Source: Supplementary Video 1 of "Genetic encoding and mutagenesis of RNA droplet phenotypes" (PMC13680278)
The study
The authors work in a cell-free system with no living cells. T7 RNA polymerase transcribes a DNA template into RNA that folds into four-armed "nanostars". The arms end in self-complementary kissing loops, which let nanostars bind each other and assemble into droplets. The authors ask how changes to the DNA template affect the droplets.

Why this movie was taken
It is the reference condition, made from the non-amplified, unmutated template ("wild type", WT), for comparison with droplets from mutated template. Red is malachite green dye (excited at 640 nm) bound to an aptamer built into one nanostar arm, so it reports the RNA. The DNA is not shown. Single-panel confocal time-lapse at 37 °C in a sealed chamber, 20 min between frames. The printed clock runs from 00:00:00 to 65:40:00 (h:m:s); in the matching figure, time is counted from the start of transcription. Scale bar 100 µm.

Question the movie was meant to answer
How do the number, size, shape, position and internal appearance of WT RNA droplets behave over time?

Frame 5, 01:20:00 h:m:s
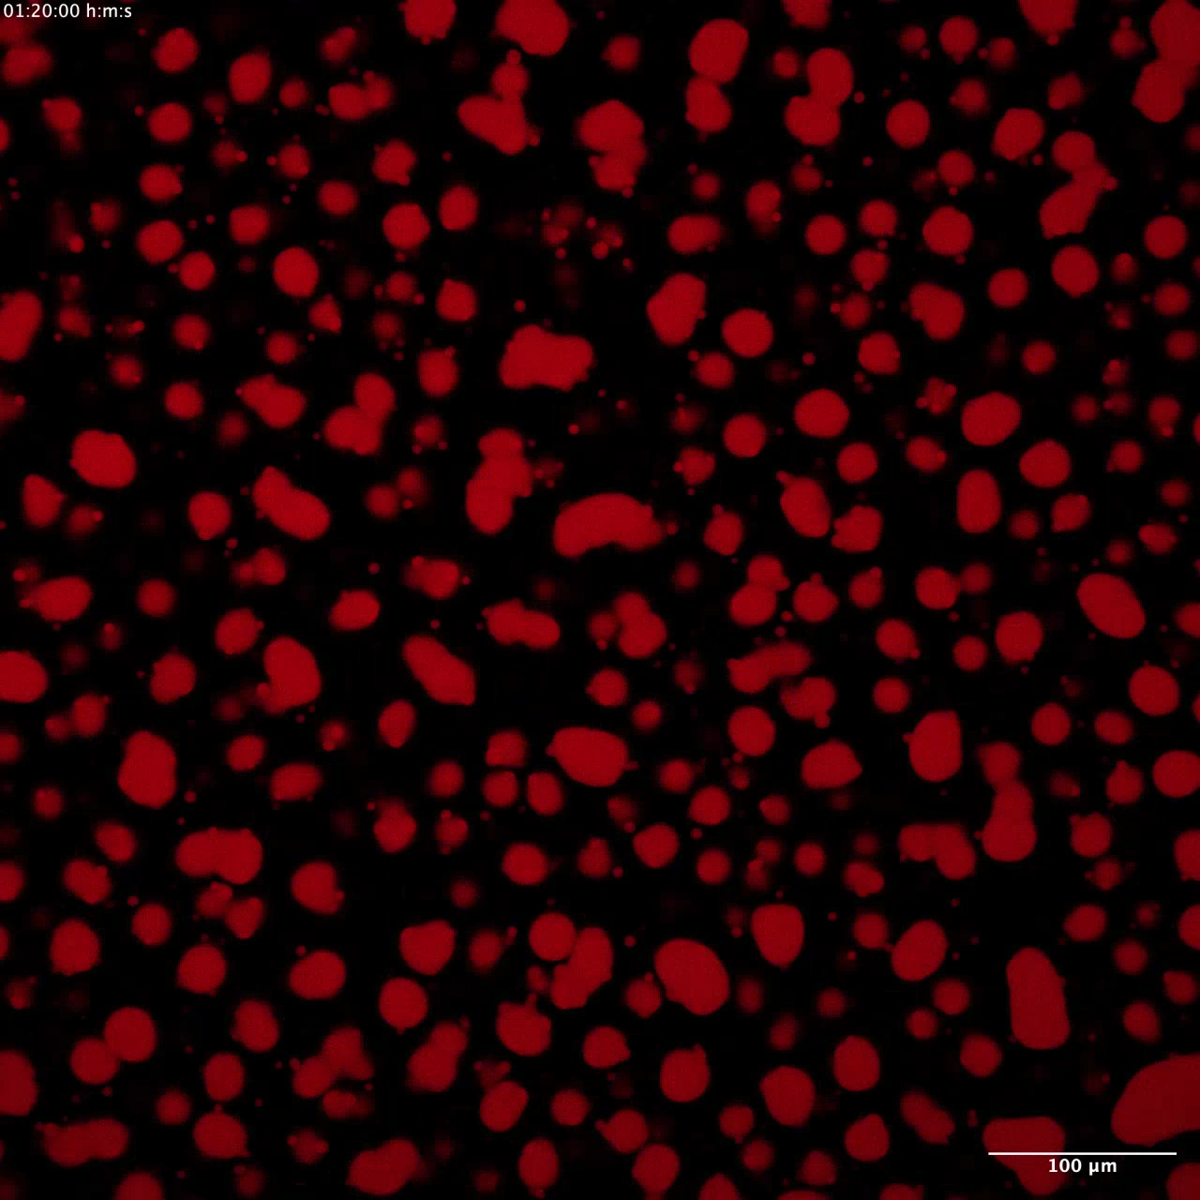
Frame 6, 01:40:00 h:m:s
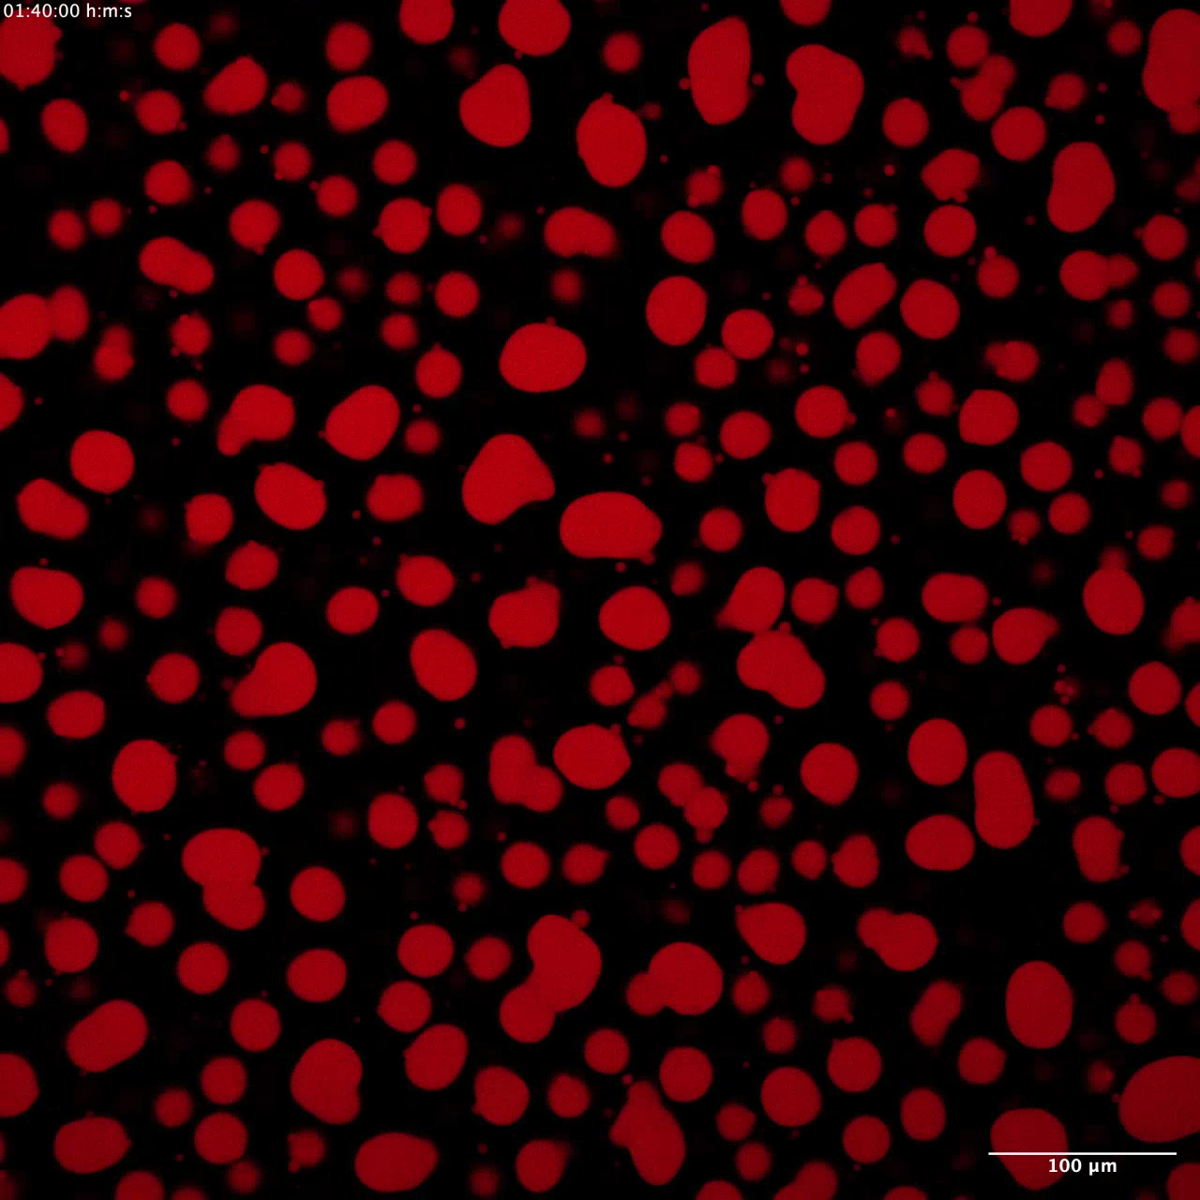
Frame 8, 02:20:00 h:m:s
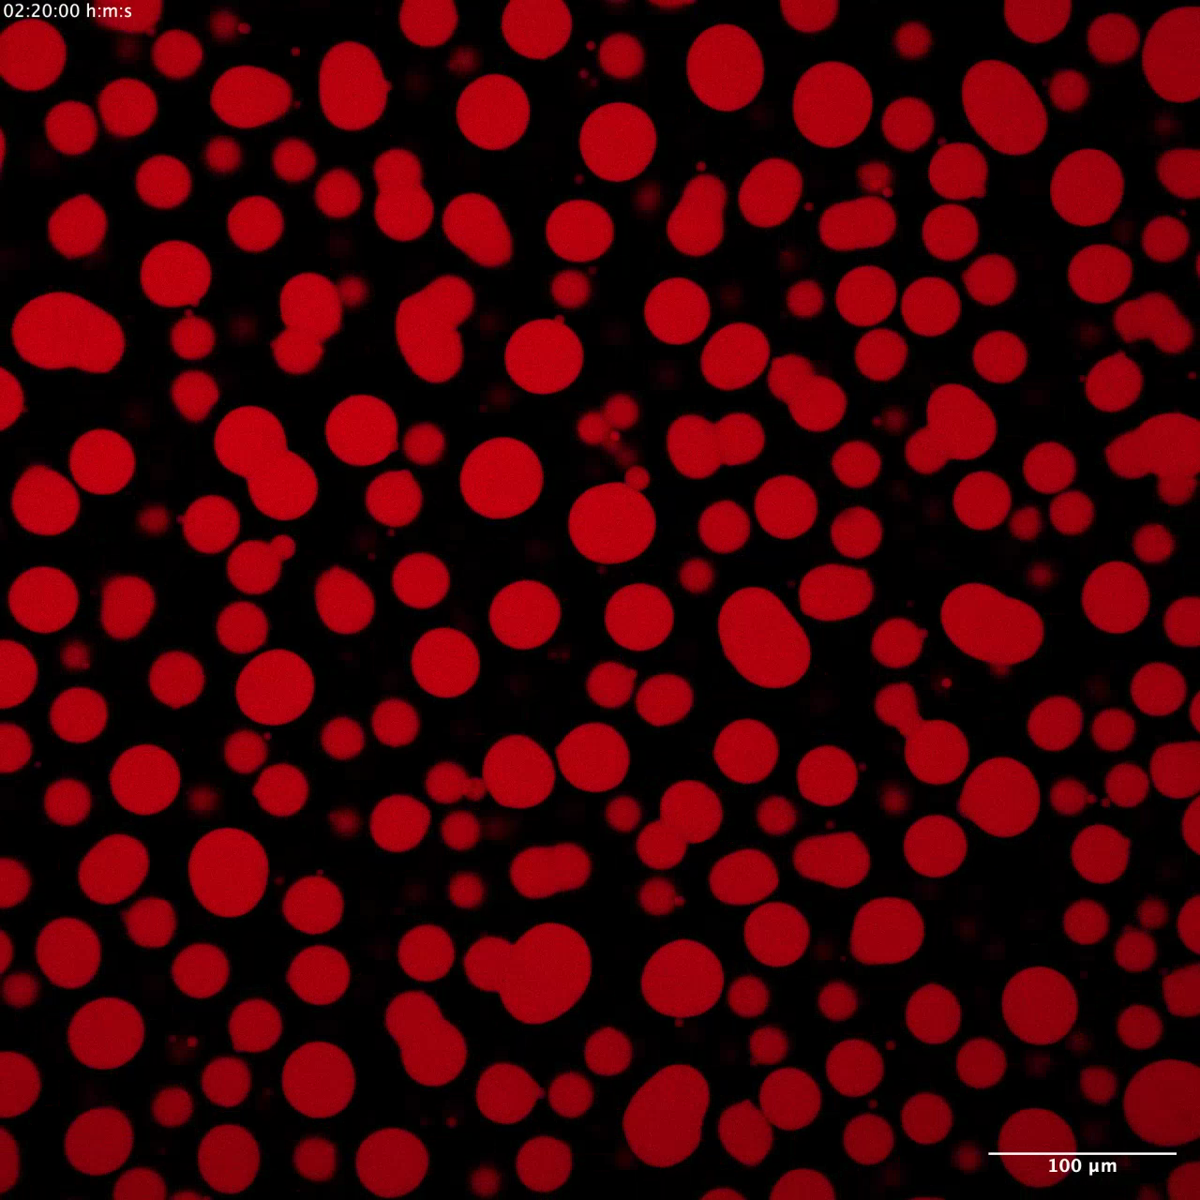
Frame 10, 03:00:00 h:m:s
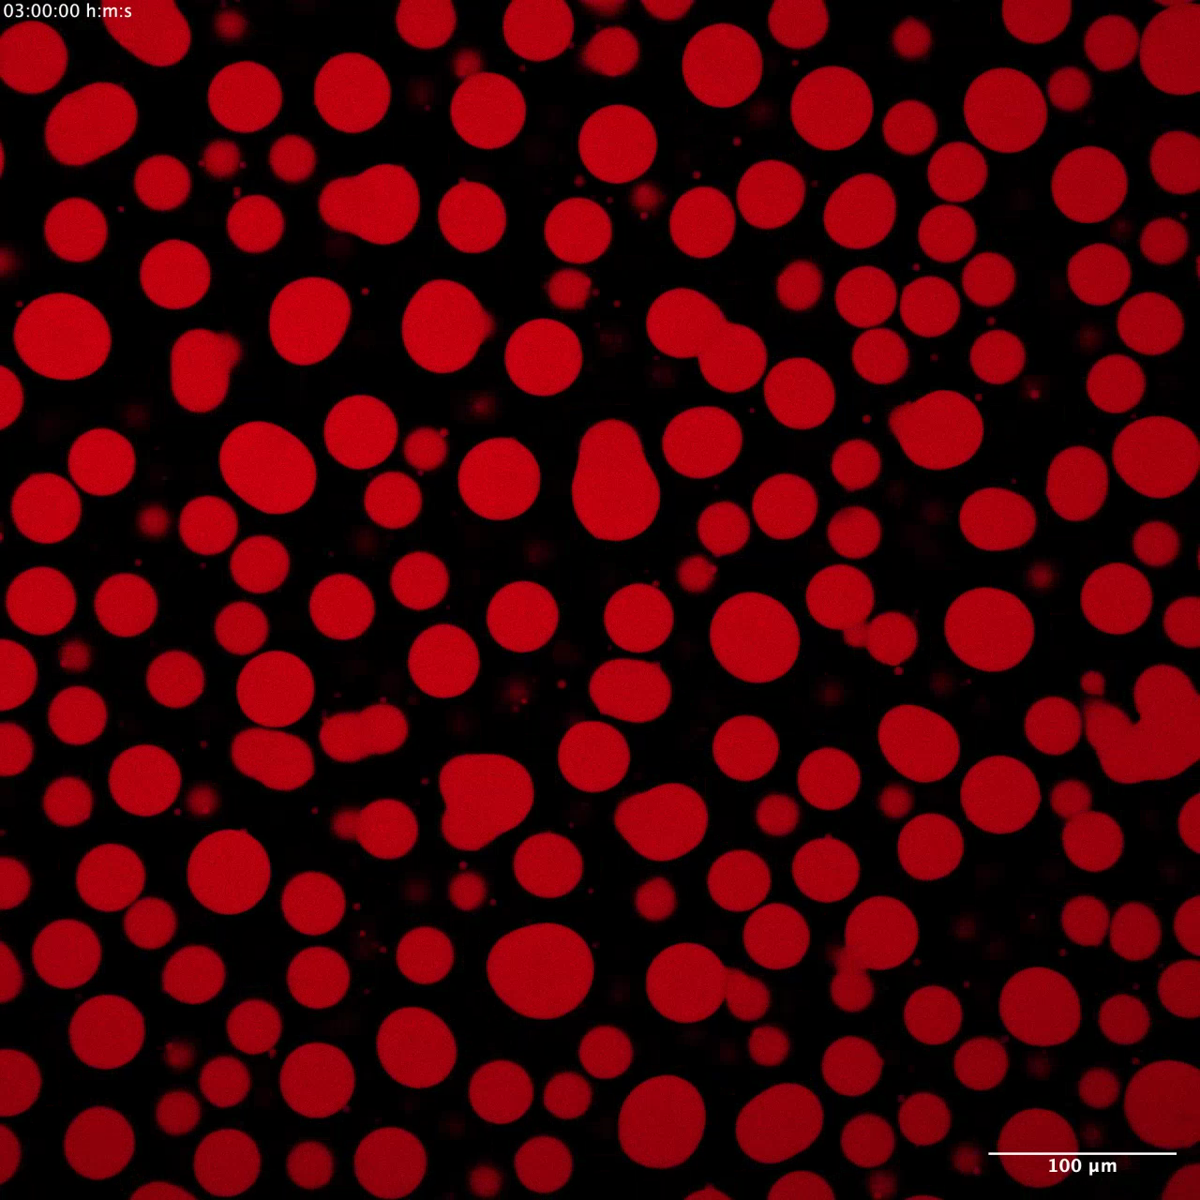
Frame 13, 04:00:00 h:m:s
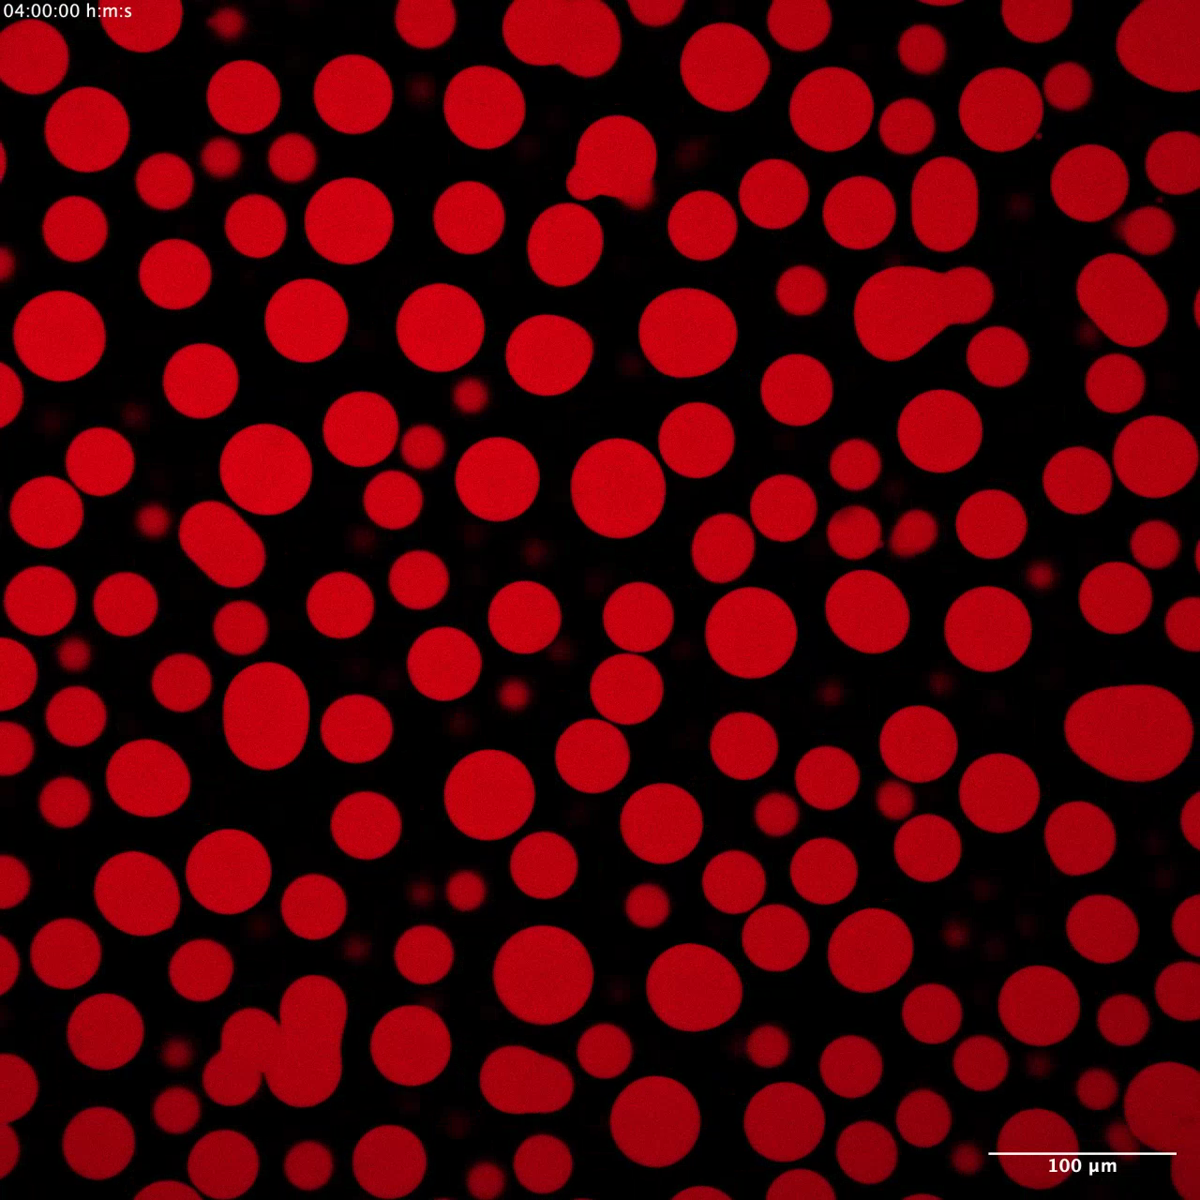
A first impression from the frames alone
Malachite green signal inside droplets keeps rising for about 12 h, although added RNA should increase droplet volume rather than dense-phase concentration. The notes record the interior signal of untouched droplets rising about 10% in 20 min early on, nearly 10% by 02:20, about 6% in each of the next two intervals, then 2-4% until about 13:00, continuing after widths stop changing near 08:00. The sheets show the same brightening. For a simple one-component condensate at fixed temperature and salt, the dense-phase concentration is set by phase equilibrium, so new nanostars should enlarge droplets without raising brightness. A fixed dye pool shared by more RNA should, if anything, lower brightness per volume. Something else may be maturing: aptamer folding or dye loading, tightening of the network as kissing loops find better partners, or a change in free Mg2+ as nucleotides are used and pyrophosphate forms. The cause is inferred, and laser warm-up is a real rival.

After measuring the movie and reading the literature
Droplet brightening comes partly from shared signal steps
RNA droplets in this one movie do brighten for about twelve hours, but nearly half of the rise before eight hours and all net rise after it fall in sudden steps that also occur in a separate mutant sample, so the movie does not show that the droplets slowly became denser.

The question is whether WT RNA droplets slowly become denser, or better folded, for about twelve hours. What cannot be tested comes first: there is no reference dye, laser record or second WT movie, and the background is clipped. Causes are therefore inferred.

The raw brightening is real. Droplet cores rise from 02:20 to 08:00 in 38 of 38 tracked WT droplets, by 16 log percent, and from 08:00 to 11:40 in 90 of 91, by 4.5. After that they are flat or fall. Droplets already wider than 30 µm rise as much as the rest, so growth in size is not the reason.

The time course is a staircase. An independent search finds ten WT steps, nine of them also in the mutant movie. The two samples' frame-to-frame changes correlate at 0.95, which none of 47 time shifts reaches. At frame 26, 93 of 93 WT and 72 of 72 mutant droplets step up; at frame 60 all drop. Diameters stay fixed, and in the two steps profiled centre and edge move together. Two samples with different shapes and histories changing at once point to the microscope. Which part of it is unknown.

Before 08:00 steps hold 7.8 of 16.4 log percent. From 08:00 to 11:40 they hold 4.53 of 4.54. Outside step frames, 0 of 89 droplets rise between 08:00 and 15:40.

Several measurements count against a simple gain account. Steps are larger at the bottom of the field. Some weak steps are unclear in the mutant. If steps only restore a fading laser, splitting by step hides real change; comparing frames just after steps leaves 1.45 log percent from 27 to 36, in 90 of 91 droplets. The smooth early part is somewhat larger in the mutant than in WT.

What stays open is a smooth rise of about 8.7 log percent before 08:00. It ends near the end of volume growth and is nearly uniform inside droplets. Local chemistry and drift both fit. Dye shortage is unlikely, with 100 µM dye for about 38 µM RNA.

In the text and supplementary figures seen, the paper does not report brightness over time; the main figure panels could not be displayed. Earlier work on similar droplets found a transient and then a plateau.

Conclusion, for one WT and one mutant field: the rise is seen, the twelve-hour maturation is not supported, and the early part is unassigned.

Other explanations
1. Real change in the WT dense phase (network tightening, aptamer folding, freed Mg2+). For: 38/38 droplets rise outside steps before 08:00, ending with volume growth; nearly uniform in space (13->25: 1.08 at centre, 1.09 at 0.6-0.7R, 42 droplets), as expected for a local change in a phase with almost no RNA recovery in FRAP (Supp. Fig. 6e). Against: gain drift looks the same, Mut rises too, and outside steps it reverses after 08:00 in 89/89. No test here separates the causes. About 0.35 for a real contribution of at least 5% before 08:00; 0.1 for the claimed 12 h course.

2. Dye. Time-lapses had 100 µM malachite green; the nucleotides make about 38 µM nanostars (WT2 calibration), so dye is in molar excess and the reader's shared-pool argument is weak. Related droplets exchange aptamer dye fast. Dye loading was not measured here. 0.05.

3. New RNA added at the rim. WT centre hardly lags; larger Mut droplets lag clearly (13->25: 1.055 centre, 1.14 at 0.6-0.8R, 25 droplets), so the measurement can detect it. Vacuoles confound that Mut lag. 0.05 as main WT cause.

4. Growth into the optical section. Real below 30 µm and before frame 8; small after. 0.03.

5. Focus shift at steps. Diameter is fixed at all 12 frames tested. 0.02.

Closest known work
PMC11567899 (Fabrini et al. 2024; opened, passages) is nearest. Same: co-transcriptional nanostar droplets with malachite green aptamer; bulk signal rises fast then slows or plateaus, with differences ascribed to aptamer folding or dye complexation; the bulk-to-condensate ratio plateaus after a transient. Differs: no single-droplet brightness over hours in the passages read, and a ratio cancels gain. Left as new: only the unassigned early part in one WT field.

PMC11289419 (Stewart et al. 2024; opened, passages): RNA amount and droplet size both double within 3 h; no dense-phase brightness course found.

PMC6438524 (not opened, abstract only): says constant illumination usually needs a power meter even on a confocal.

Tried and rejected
Background as gain reference: clipped. Size: too small after frame 8. Focus: diameter constant. Saturation: at most 7 pixels in a frame. Chance coincidence of steps: 0/47 shifts. Video 6: 230 to 249 grey levels with no matching steps (best correlation 0.25); this would count against a universal step, but it may be another session or scaled per frame. Videos 3-4 are bright field and Video 5 theory, not opened. Searches on Mg2+ release, aptamer folding and laser drift gave nothing closer. Corrected from my first draft: the raw rise does last to about 11:40, and the smooth part is not equal in WT and Mut.

